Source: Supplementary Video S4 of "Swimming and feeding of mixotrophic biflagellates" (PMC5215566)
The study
The authors film two species of haptophyte, single-celled marine algae with two flagella that both photosynthesise and capture prey. They measure the water flow around swimming cells and model it, to ask how the arrangement and beat of the flagella relate to swimming, being noticed by predators, and feeding.

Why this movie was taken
It is a recording used for flow measurement (micro particle image velocimetry) in one species, Prymnesium parvum. One cell, with two short flagella and a short haptonema, swims freely in a thin chamber of medium seeded with neutrally buoyant polystyrene spheres, 300 nm across, as flow tracers. Single greyscale panel, 100x DIC objective, no fluorescent marker; the plane in focus is about 1 µm thick. No experimental treatment is described. Recorded at 500 frames per second (2 ms per frame if every frame was kept, so under 0.1 s in all) and shown 50 times slowed down. No clock is printed. Scale bar 10 µm.

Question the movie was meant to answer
How do the cell and its flagella move during free swimming, and how does the surrounding water move?

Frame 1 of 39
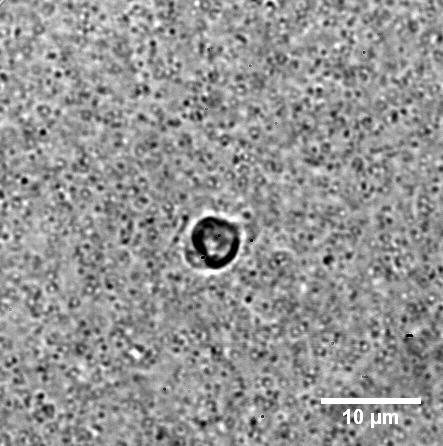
This is a single *Prymnesium parvum* cell, a mixotrophic alga whose plastids fix carbon while it can also take up prey. Two flagella and a short haptonema emerge close together at one pole of such cells. In eukaryotic flagella, dynein motors slide the microtubule doublets of the axoneme, and this sliding becomes travelling bends that push on the water. The haptonema has its own microtubules but does not beat like a flagellum. For a cell only about 5 µm across, viscosity overwhelms inertia, so thrust and drag balance at every instant and motion should stop almost as soon as beating stops. The recording, probably just a few beats long, asks how those strokes move the cell and the surrounding water, which affects both prey encounter and how conspicuous the swimmer is to predators.

Here the cell body is compact and rounded, with uneven internal contrast that probably comes from plastids and vesicles, although DIC alone cannot identify them. A paler lobe protrudes on one flank; it could be part of the body lying at another depth. A short dark streak beside the cell may be a piece of flagellum crossing the thin focal plane, but aligned tracer beads could look similar. The beads surround the cell closely; one still frame cannot yet show swimming direction, beat phase or flow.

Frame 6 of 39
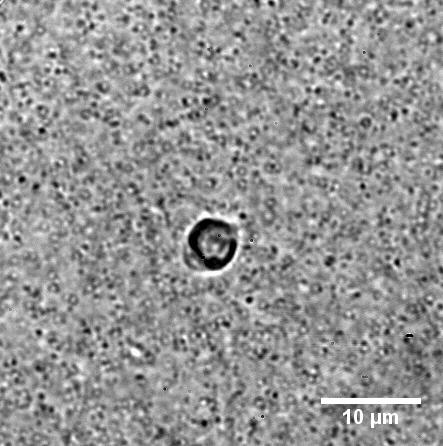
The alga slips toward the flank carrying the paler lobe, then stalls and begins to turn round. Its body covers about 0.35 µm in the first three frames, stays put for one, and moves back by less than 0.1 µm in the last. If every frame was kept, the slip runs at up to 70 µm/s and is over within 6–8 ms. A stall and reversal this quick suggest the to-and-fro of a beat, so the swimming direction is not yet clear. The short streak beside the body fades, and then a thin curved filament appears farther out on the same side. This favours a flagellum sweeping through the thin focal plane over aligned beads, though the break leaves its identity and stroke direction uncertain.

A bead close to the opposite flank shifts with the cell by a similar amount, while one several micrometres away barely moves. That fits viscous water clinging to the body, or a bead stuck to it; Brownian motion alone could move a 300 nm bead about 0.2 µm in this time.

The internal contrast also rearranges, probably through slight rolling or a change in depth. The tiny specks on the body that stay fixed as it moves are camera artefacts, not organelles.

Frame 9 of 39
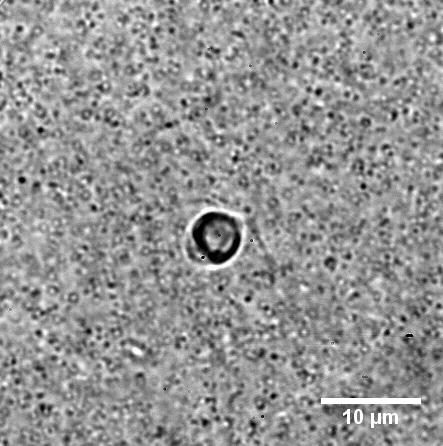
The alga now moves fast in the opposite direction: its body covers about 0.75 µm away from the paler lobe in three frames, with smaller displacement in the first frame than in the next two. If no frames were dropped, that averages about 125 µm/s. The earlier slip toward the lobe was therefore probably the backward part of a beat, not the swimming direction.

A thin, faint filament about 6 µm long comes into view, slanting rearward from near the leading corner, while a faint arc lies just ahead of the body on the lobed side. These are probably the two flagella in a power stroke, pushing water backward and driving the body forward. The beads support this: several micrometres out on both flanks they move rearward by roughly 0.2 µm while the cell goes forward. A breaststroke-like beat would do this, but I cannot trace either filament to its base.

The dark dot ahead of this corner again keeps pace with the cell, while a large bead a few micrometres behind and to one side hardly moves. I previously called the dot a nearby bead; it may instead be the haptonema or the flagellar bases, though a bead attached to the cell or carried by the near flow remains possible.

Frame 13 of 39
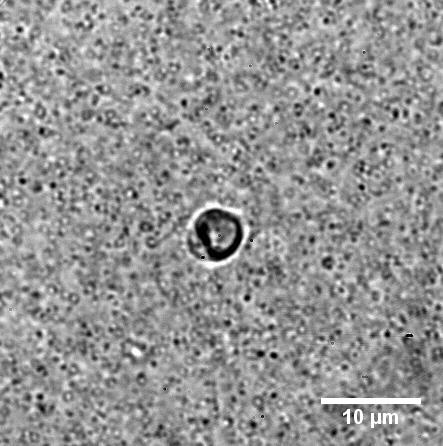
The alga's forward drive runs out. Its body covers about 0.35 µm away from the paler lobe in the first two frames, only about 0.1 µm in the third, and nothing in the last. If no frames were dropped, its speed falls from roughly 85 µm/s to zero within 8 ms. At this scale coasting is negligible, so the slowing means that net flagellar force is dropping, as expected at the end of a power stroke.

The filament on one side steepens toward the rear, then leaves the thin focal plane. On the lobed side, the arc ahead of the body swings back until it hugs the leading flank, and then a filament about 3–4 µm long emerges, pointing outward and rearward with a hooked tip. This is probably the second flagellum, with the hook marking a bend near its end, although an out-of-focus bead could form that loop. Water several micrometres out on both flanks still moves rearward and stops with the body. Filaments and flow together support a paired rearward sweep; recovery is not yet clear.

The dot at the leading corner blurs and falls behind the advancing body, so a bead carried by the near flow is now likelier than a part of the cell. The lobe and internal contrast change again, consistent with slight rolling or tilting.

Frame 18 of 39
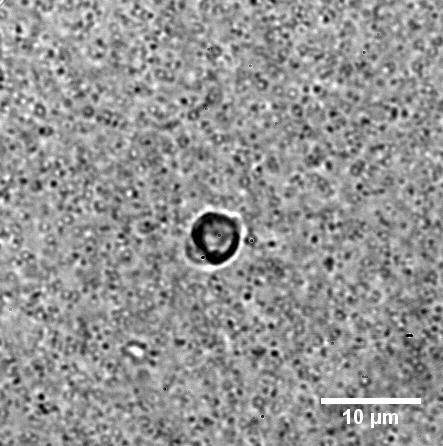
The alga goes through the backward part of its beat: the body slips about 0.5 µm toward the lobe, reversing the preceding advance. If no frames were dropped, the slip peaks near 90 µm/s in the second frame, then weakens until the body is still in the last. Even its peak is slower than that of the forward drive. The reversal sets in within a frame of the stall, as expected when viscosity leaves no glide and the body follows the net flagellar force.

The flagella are probably in recovery, bending back toward the front and pushing some water forward. The beads agree: on both flanks they drift forward, against the body's movement, by up to about 0.1 µm several micrometres out and by more close to the lobed side. The flagella themselves are harder to see; the hooked filament vanishes after the first frame and neither can be followed afterward. By the end, dark spots lie beside the flank away from the lobe, but they could be beads. The cell has so far lost about 40% of the roughly 1.25 µm it gained, so its swimming looks like large forward steps with partial slips back.

The internal contrast, which had lightened late in the drive, darkens again, which suggests that the body tilts or changes depth with the stroke more than it rolls steadily.

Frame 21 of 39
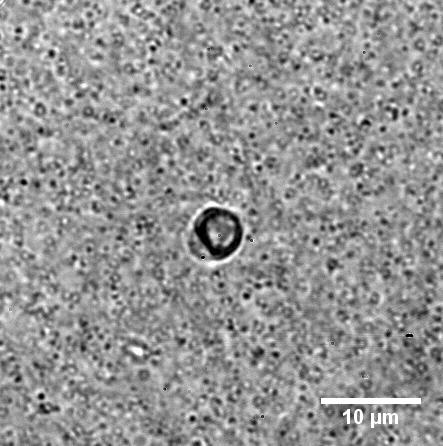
The alga has begun another power stroke. Its body moves only about 0.1 µm in the first frame, then about 0.25 µm in each of the next two, away from the lobe. If no frames were dropped, the last two steps run at roughly 130 µm/s, close to the peak of the previous drive. The gradual start suggests that flagellar force builds over a few milliseconds, since inertia is negligible. The last forward drive started about 12 frames ago, so one beat probably takes about 24 ms, near 40 Hz. The new step more than recovers what the backward slip cost.

The flagella are hard to follow. A faint line ahead of one leading corner, a faint streak ahead of the body on the lobed side and dark spots beside the other flank could be flagella crossing the focal plane, but beads could produce each of these.

The water shows the stroke more clearly. Several micrometres out on both flanks, beads move rearward by about 0.2–0.3 µm as the body goes forward, starting on the side away from the lobe about one frame before the lobed side. Beads just behind the cell follow it while those ahead lag, as expected if the flagella start their sweep at the front and push water back there.

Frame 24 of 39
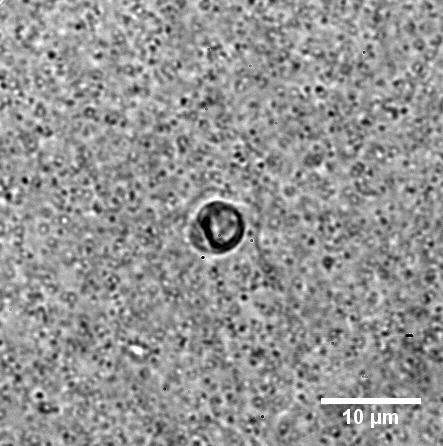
The alga is in the second half of its power stroke, with thrust already falling. The body advances another 0.6 µm or so away from the lobe, in steps that shrink from about 0.27 to 0.15 µm. If no frames were dropped, its speed drops from roughly 135 to 75 µm/s. This drive has now covered about 1.25 µm, as much as the previous one, which suggests a repeatable beat.

The motion fits a paired rearward sweep. A faint filament on the lobed side first extends outward from the leading side, then curves around that flank. On the other side, the faint line ahead of the cell gives way to a curved filament trailing outward and rearward. The ambiguous line ahead in my last note was therefore probably a flagellum, although neither base is visible.

A dark dot beside the body follows part of the way, as a bead dragged by the near flow would. Farther out, beads on both flanks are carried rearward by about 0.2 µm, fading first on the side away from the lobe. Beads ahead now follow the cell while those behind slow down, the reverse of the start of the drive, as expected once the flagella have swept from the front to the rear. The lobe's changing inner border again suggests slight rolling or tilting.

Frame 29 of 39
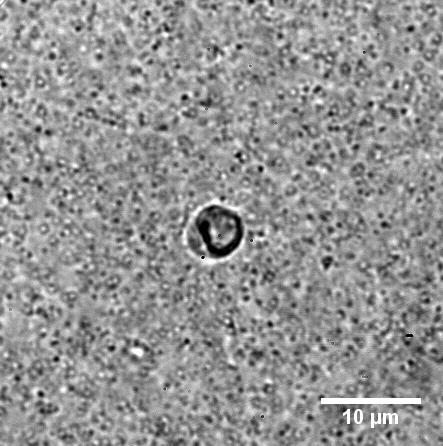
The alga has passed from power stroke into recovery, and its body slips rearward again. It stalls in the first frame as forward and backward flagellar forces roughly cancel, then falls back about 0.45 µm over four frames, fastest in the second of these. If no frames were dropped, the slip averages about 55 µm/s, peaks near 95 µm/s and is almost over by the last frame. The preceding reversal came about 12 frames earlier, supporting a beat near 40 Hz. The cell now lies about 0.8 µm ahead of where its previous slip ended, so it nets roughly 0.8 µm in a beat, or a little over 30 µm/s, well below its peak stroke speed.

The trailing filament on the side away from the lobe fades after the first frame. On the lobed side, a faint line lies close to the flank during the slip. This may be a flagellum bent near the body, where wall-like drag from the body limits the water it pushes, but its path forward cannot be followed. Beads near both flanks drift forward during the slip, as they would if both flagella were in recovery. The interior pattern changes little, so rolling was slight here.

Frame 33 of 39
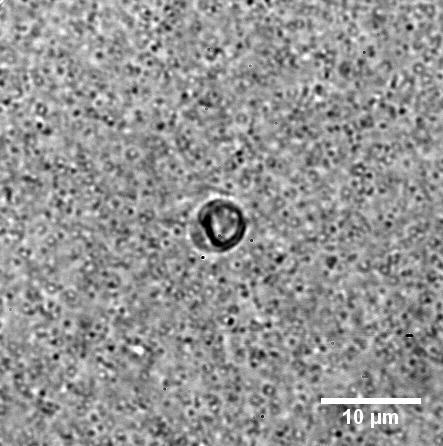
The alga has turned from recovery into a third power stroke. The body barely moves in the first frame, advances only modestly over the next two, then makes its largest step in the last: about 0.27 µm of the roughly 0.6 µm gained away from the lobe. If no frames were dropped, that final step is near 135 µm/s, so thrust again builds over several milliseconds. The slip therefore ended near 0.45 µm, and this drive starts about 12 frames after the last, keeping the beat near 40 Hz and progress near 30 µm/s.

As the body speeds up, a thin arc appears across its front and, by the end, a faint line extends sideways from the lobed flank. These are probably flagella brought forward in recovery and now sweeping outward, where broadside drag is greatest, but neither base nor continuity can be traced. Beads about 5 µm ahead hardly shift, not because the water everywhere is quiet: beads behind the cell follow it forward and those several micrometres out on both flanks are carried rearward by about 0.1–0.2 µm. Early in the stroke, flagella pushing water back near the front probably offset the forward flow made by the advancing body.

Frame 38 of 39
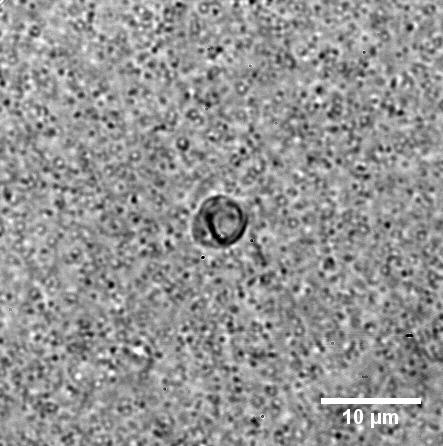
The alga finishes its third power stroke and tips into recovery. The body advances about 0.24 µm in the first frame and progressively less over the next two, stalls, and then slips back just under 0.1 µm in the last. If no frames were dropped, its speed falls from about 120 µm/s to zero within 8 ms. This drive thus totals about 1.2 µm, like the earlier two. The reversal comes about 12 frames after the previous one, where a 24 ms beat predicts it.

The arc across the front swings back around the lobed leading flank as the drive fades, then blurs. By the end, a dark filament about 2.5 µm long trails outward and rearward on the flank away from the lobe, probably that side's flagellum at the end of its sweep. Filaments trailed on this flank late in both earlier drives, which strengthens that reading over chance-aligned beads. Water several micrometres out on both flanks again moves rearward by about 0.2 µm during the drive and stops with the body, so both sides probably took part.

The interior dims and the lobe looks broader, with a dark spot inside, consistent with tilting, rolling or a change in depth.

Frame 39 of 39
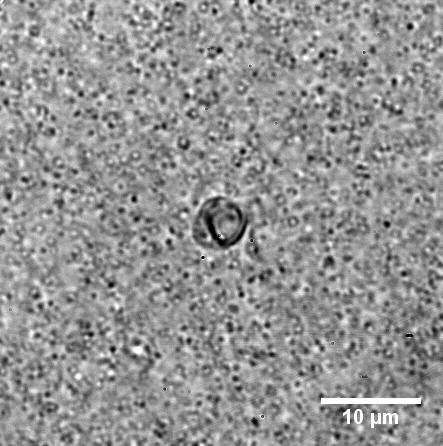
The alga's recovery is under way: the backward slip speeds up, with about 0.15 µm lost in this single frame. If no frames were dropped, that is roughly 75 µm/s, close to the speed of the earlier slips. With three reversals from forward to backward now spaced about 12 frames apart, a beat near 40 Hz holds across the whole recording.

The trailing filament no longer points out and rearward. A shorter, darker segment now lies nearly parallel to the flank and closer to it, next to a paler loop. This is probably the same flagellum bending and being drawn in at the start of recovery, when a folded shape near the body pushes less water than the outstretched power stroke. The water gives some support: beads several micrometres out on both flanks now shift forward by about 0.05 µm, against the body's slip. That asymmetry is what lets a cell without inertia keep part of each advance. One frame cannot exclude a bead beside the flagellum or a change in depth, and a faint line near the opposite leading flank is too weak to assign to the second flagellum.

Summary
*Prymnesium parvum* turns axonemal bending into a step-and-slip swim. Where viscosity dominates, power strokes must push more water backward than recovery strokes push forward. Assuming 2 ms per frame, the cell slips back until about 6 ms (frames 1–4). It then makes three forward drives of roughly 1.2–1.3 µm, at about 8–22, 34–48 and 56–70 ms. Between drives it loses about 0.5 µm, and a new slip begins by 74 ms (frame 38). Stroke speeds peak at 120–150 µm/s, but the cell gains only about 0.75 µm per beat, or 30 µm/s. Reversals recur about every 24 ms, near 40 Hz. In each drive an arc ahead of the body swings back around the lobed flank and a filament trails on the other, so both flagella probably sweep from front to rear. Their recovery path was mostly out of the thin focal plane. The body lightens during drives and partly darkens again in the slips, on top of a steady dimming, which suggests tilting or a change in depth.

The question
Body motion is clear: forward drives (frames 5–12, 18–25 and 29–36) alternate with backward slips (frames 1–4, 13–17, 25–29 and 37–39). Flagellar motion is partly shown. The arcs and filaments (frames 9–13, 20–24 and 32–38) favour a breaststroke-like sweep on both sides, but no whole flagellum, base or recovery stroke can be followed. A companion recording of this species (Video S2) shows that beat openly: both flagella swing back together, then return folded near the body.

The water also answers. During drives, beads 6–10 µm to either side of the cell centre move rearward at about 30 µm/s, while beads close ahead and behind follow the body at roughly half its speed; slips reverse this more weakly. Flow on the flank away from the lobe starts 2–4 ms before the lobed side, so the flagella are probably nearly, not exactly, in step. Beads behind follow first and beads ahead last, as expected if the push moves from front to rear. Along the swimming axis the disturbance is slight beyond about 12 µm. The paired flagellar paths in depth and the full three-dimensional flow remain unseen.

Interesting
The cell gives back about 40% of each drive. *Chlamydomonas*, also a breaststroker, likewise steps back in recovery and further forward in the power stroke [PMC12350500]. The loss could be the cost of two short flagella recovering beside a broad body, or of producing oscillating flow that helps prey contact. The repeated loss is fairly certain; its function is a guess. Filming many cells while tracking flagellar shape and bead capture would test this.

The paler lobe stays on the rear flank throughout. It might be a storage vacuole or food vacuole, since motile haptophytes take up prey at the posterior end and a close relative, *Prymnesium patellifera*, appears to engulf large prey there with pseudopodia [PMC11982794], or simply body at another depth. Confidence is low. Fluorescent prey, an acidic-vacuole dye and focal stacks would separate these.

The body's contrast changes with the beat and partly reverses in the slips. The cell may rock or change depth with each stroke because its beat is not quite in the focal plane. Confidence is moderate that tilt or depth changes, low that it rolls steadily. Three-dimensional tracking of plastid fluorescence would measure rotation per beat.

